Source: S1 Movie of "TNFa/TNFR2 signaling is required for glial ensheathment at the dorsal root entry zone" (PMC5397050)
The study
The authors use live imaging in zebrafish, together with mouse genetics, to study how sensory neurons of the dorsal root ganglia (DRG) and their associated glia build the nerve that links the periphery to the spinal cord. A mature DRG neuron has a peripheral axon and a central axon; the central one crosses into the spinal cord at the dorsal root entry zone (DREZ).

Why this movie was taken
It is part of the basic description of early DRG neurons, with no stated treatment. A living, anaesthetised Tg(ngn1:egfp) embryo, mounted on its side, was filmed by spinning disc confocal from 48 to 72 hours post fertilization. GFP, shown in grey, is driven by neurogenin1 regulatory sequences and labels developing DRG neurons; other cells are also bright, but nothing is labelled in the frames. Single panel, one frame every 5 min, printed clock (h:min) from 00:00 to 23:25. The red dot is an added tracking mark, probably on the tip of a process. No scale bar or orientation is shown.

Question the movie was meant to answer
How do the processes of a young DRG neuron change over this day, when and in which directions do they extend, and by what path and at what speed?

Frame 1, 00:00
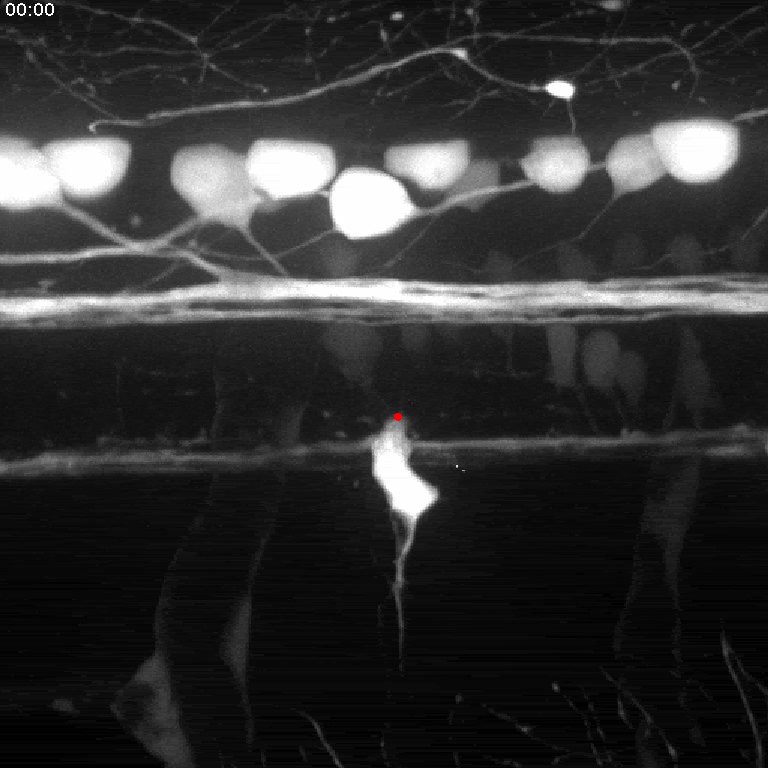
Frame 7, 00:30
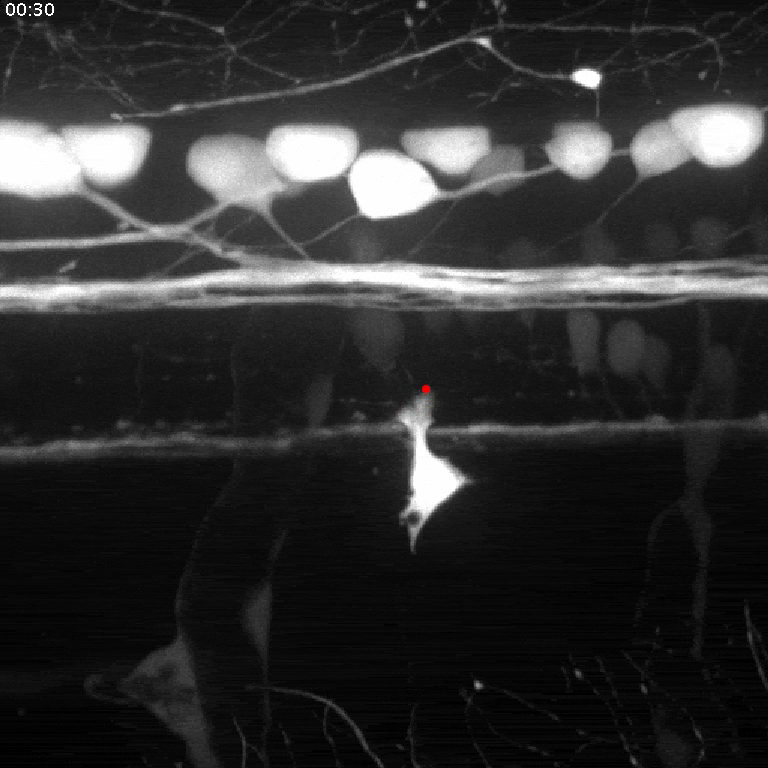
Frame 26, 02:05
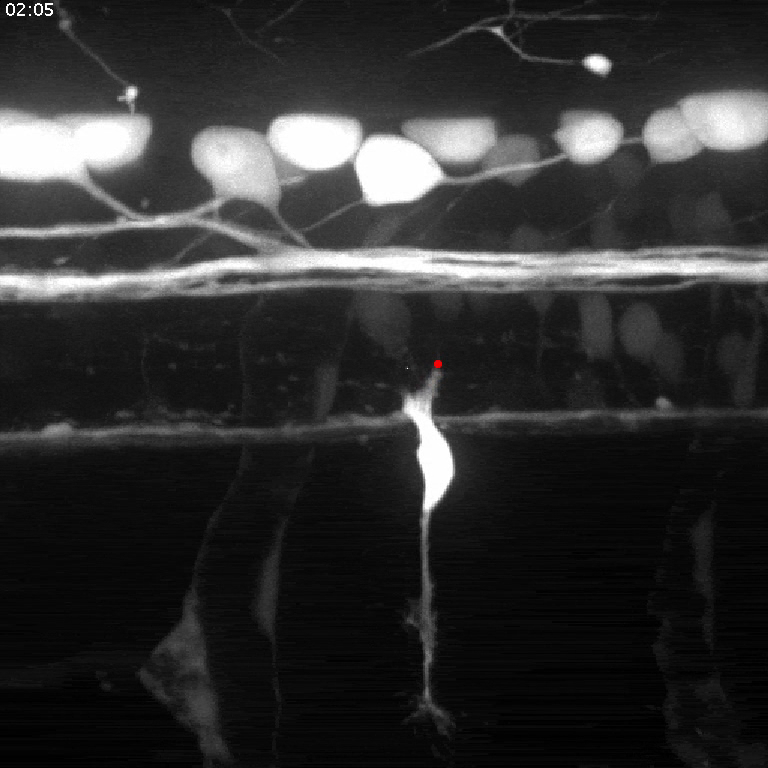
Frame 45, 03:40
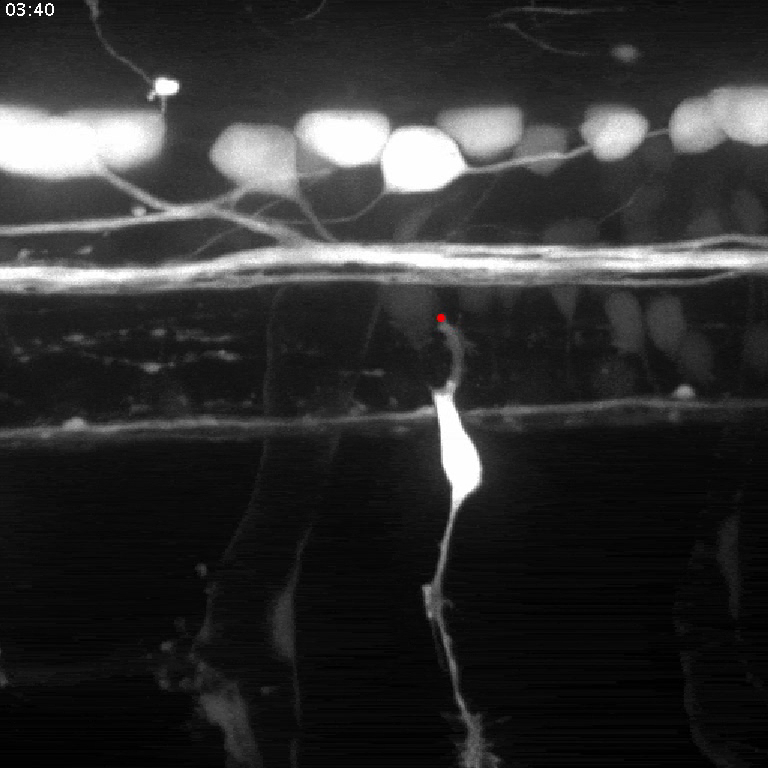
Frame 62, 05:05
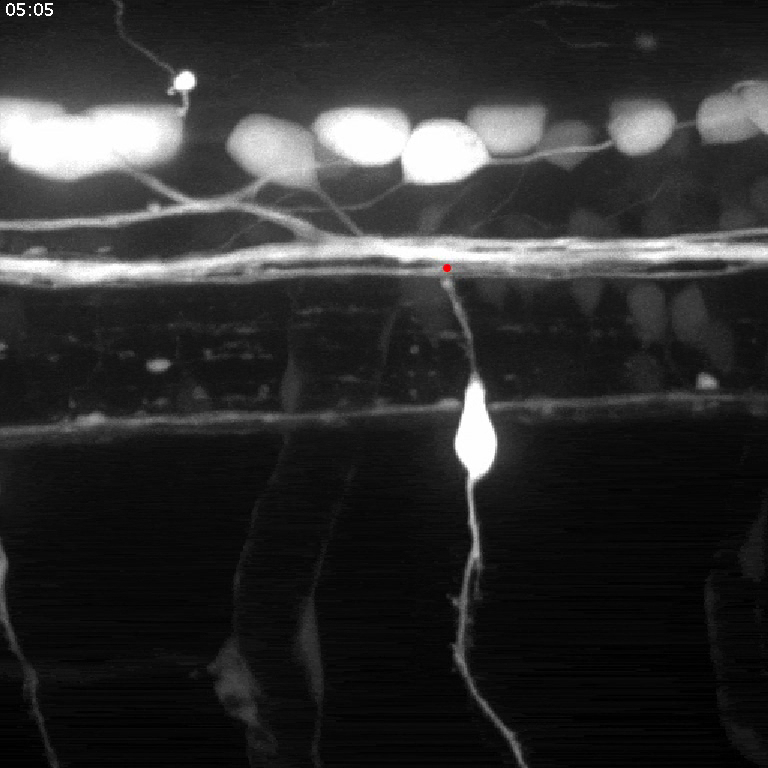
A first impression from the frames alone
The two ends of the young neuron seem to take turns growing. Seen: the ventral process collapses to a stub by 00:30 while the dorsal end forms a flared tip. The dorsal tip pulls back by about 01:00 while the ventral process regrows. The dorsal process jumps forward at about 02:45-03:10 while the ventral tip stalls as a ruffled patch. The dorsal tip then slips back after 03:10, as the ventral growth cone advances out of view. Established: neurites of one neuron can compete for microtubules, membrane and growth regulators. Inference: a whole-cell tug-of-war may set the order of peripheral and central outgrowth, instead of each axon following only its local cues. Alternatives are coincidence among a few episodes, or tissue movement along the dorsoventral axis. The ventral tip soon leaves view, so few cycles can be tested.

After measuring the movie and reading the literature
One young neuron's two ends swell in turn
In one of two zebrafish sensory neurons that could be measured, the process heading for the spinal cord tended to shrink while the process heading for the skin filled out, and the reverse, for about 3.5 hours; the cause was not tested.

The deciding tests are missing or negative. Only two neurons could be measured, one did not show the effect, and no movie cuts one process while watching the other.

A young dorsal root ganglion neuron sends one process up to the spinal cord and one down to the skin. The first reader thought the two take turns growing. I measured both from the line beside the cell and from the dorsal tract, because the embryo drifts early on.

The opening is real. In 30 minutes the ventral process pulls back 64 pixels to a stub while the dorsal end flares and gains 15; in the next 30 minutes ventral gains 67 and dorsal loses 22. After that, tips do not strictly alternate. Both advance in frames 17-28, and 20 of 41 scored steps are opposite. The weak negative velocity correlation depends on the authors' red dot and vanishes with a thresholded dorsal tip.

Bulk is better. Projected area of the dorsal process falls when ventral area gains, with r about -0.6 to -0.65 over 15 minutes and surrogate p of 0.0006-0.007 at the main settings. By eye, the dorsal base thins as the ventral patch fills out around frames 28-34, so the "stalled" patch was at first gaining area. Focus, brightness and soma position do not remove it. But I looked at area after tips, a high ventral threshold abolishes it, and it weakens far from the soma. Raw 15-minute steps are opposite in only 9 of 14, 9 of 13 and 8 of 13, so it is mainly one end slowing as the other speeds up.

S2 does not repeat it. With the line search corrected, nine settings give r from -0.23 to +0.34 in the clean period, none significantly negative. Adding the S1 pattern to S2 showed a weaker coupling could be missed. S3 is unusable before cord entry.

I put independent bouts at 0.65, real coupling in this cell at 0.2 and measurement effects at 0.15. No cause was tested.

The paper reports transient ventral then dorsal protrusions and plots only dorsal growth cones; its axotomies score a reporter, not the other process. Out-of-phase neurites are established in unpolarised brain neurons. What is left as new is one DRG neuron of two. Tracking both ends in many neurons with a wider field would settle it.

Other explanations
1. Real coupling inside this cell (competition for material or a soma-driven alternation), about 0.2. For: zero-lag antiphase of area in S1. Against: S2 shows none. S2 is only a weak negative: full-size S1 fluctuations added to S2 give r -0.45/-0.32/-0.09 (15 min) and -0.55/-0.37/-0.31 (30 min) in three windows, so weak coupling could be missed. In the first S2 analysis one 43-frame window reached -0.34 and -0.37 at 30 min at two settings, and one tip setting gave r -0.21 (one-sided p 0.04); other windows and settings ran to +0.38. Tubulin, membrane and actomyosin cannot be told apart.
2. Soma shape spilling into the ventral box, about 0.07. For: effect weakens with distance from the soma. Against: survives partialling on soma position.
3. Focus or brightness, about 0.05. For: skin axons fade around frames 12-17. Against: six proxies leave r at about -0.65.
4. Tissue movement along the dorsoventral axis, about 0.03. For: real drift. Against: same result from line or tract; soma steps unrelated to tip steps (r -0.05, -0.01).
Filopodial noise in the red dot adds to the tip result in any case.

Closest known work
Nearest: PMC13538037 (opened; Nature 2026). In unpolarised cultured hippocampal neurons and embryonic cortical slices, one neurite extends at a time before retracting (cross-correlation in 101 and 49 neurons), with a soma-started actin wave. Same: out-of-phase bouts among processes of one cell. Differs: multipolar brain neurons before axon choice, not a DRG neuron with two axons in a whole fish. Left as new: a single S1 DRG neuron whose central and peripheral processes changed area out of phase, with 1 of 2 neurons showing it.
PMC4805541 (opened): actin waves give bursts of neurite growth lasting about 30 min and competition, in culture.
PMC3911915 (opened): model of a branch growing while siblings retract, through tubulin.
PMC3121664 (opened): zebrafish Rohon-Beard neurons; surplus peripheral neurites retract; loss of LIM-HD activity reduces peripheral axons and speeds central ones. In the passages read, no alternation in time.
PMC6362287 (opened): DRG neurite retracting to the soma with a flared tip; the passages read do not compare the two ends.
PMC3173449 (opened): second neurite forms opposite the first; model.

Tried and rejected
Strict tip turn-taking (sign table null); thresholded dorsal tip (no correlation); drift, focus, brightness and soma position as sole source; repeat in S2 (none; limited power); a one-hour rhythm, claimed in my first draft and withdrawn (dorsal area peaks at frames 7, 24-27 and 43 are 80-100 min apart, and there are too few); the second neuron in S1 enters at the edge with its ventral process already leaving the field; S3. Cutting one process could not be tested: source axotomies do not score the other end.

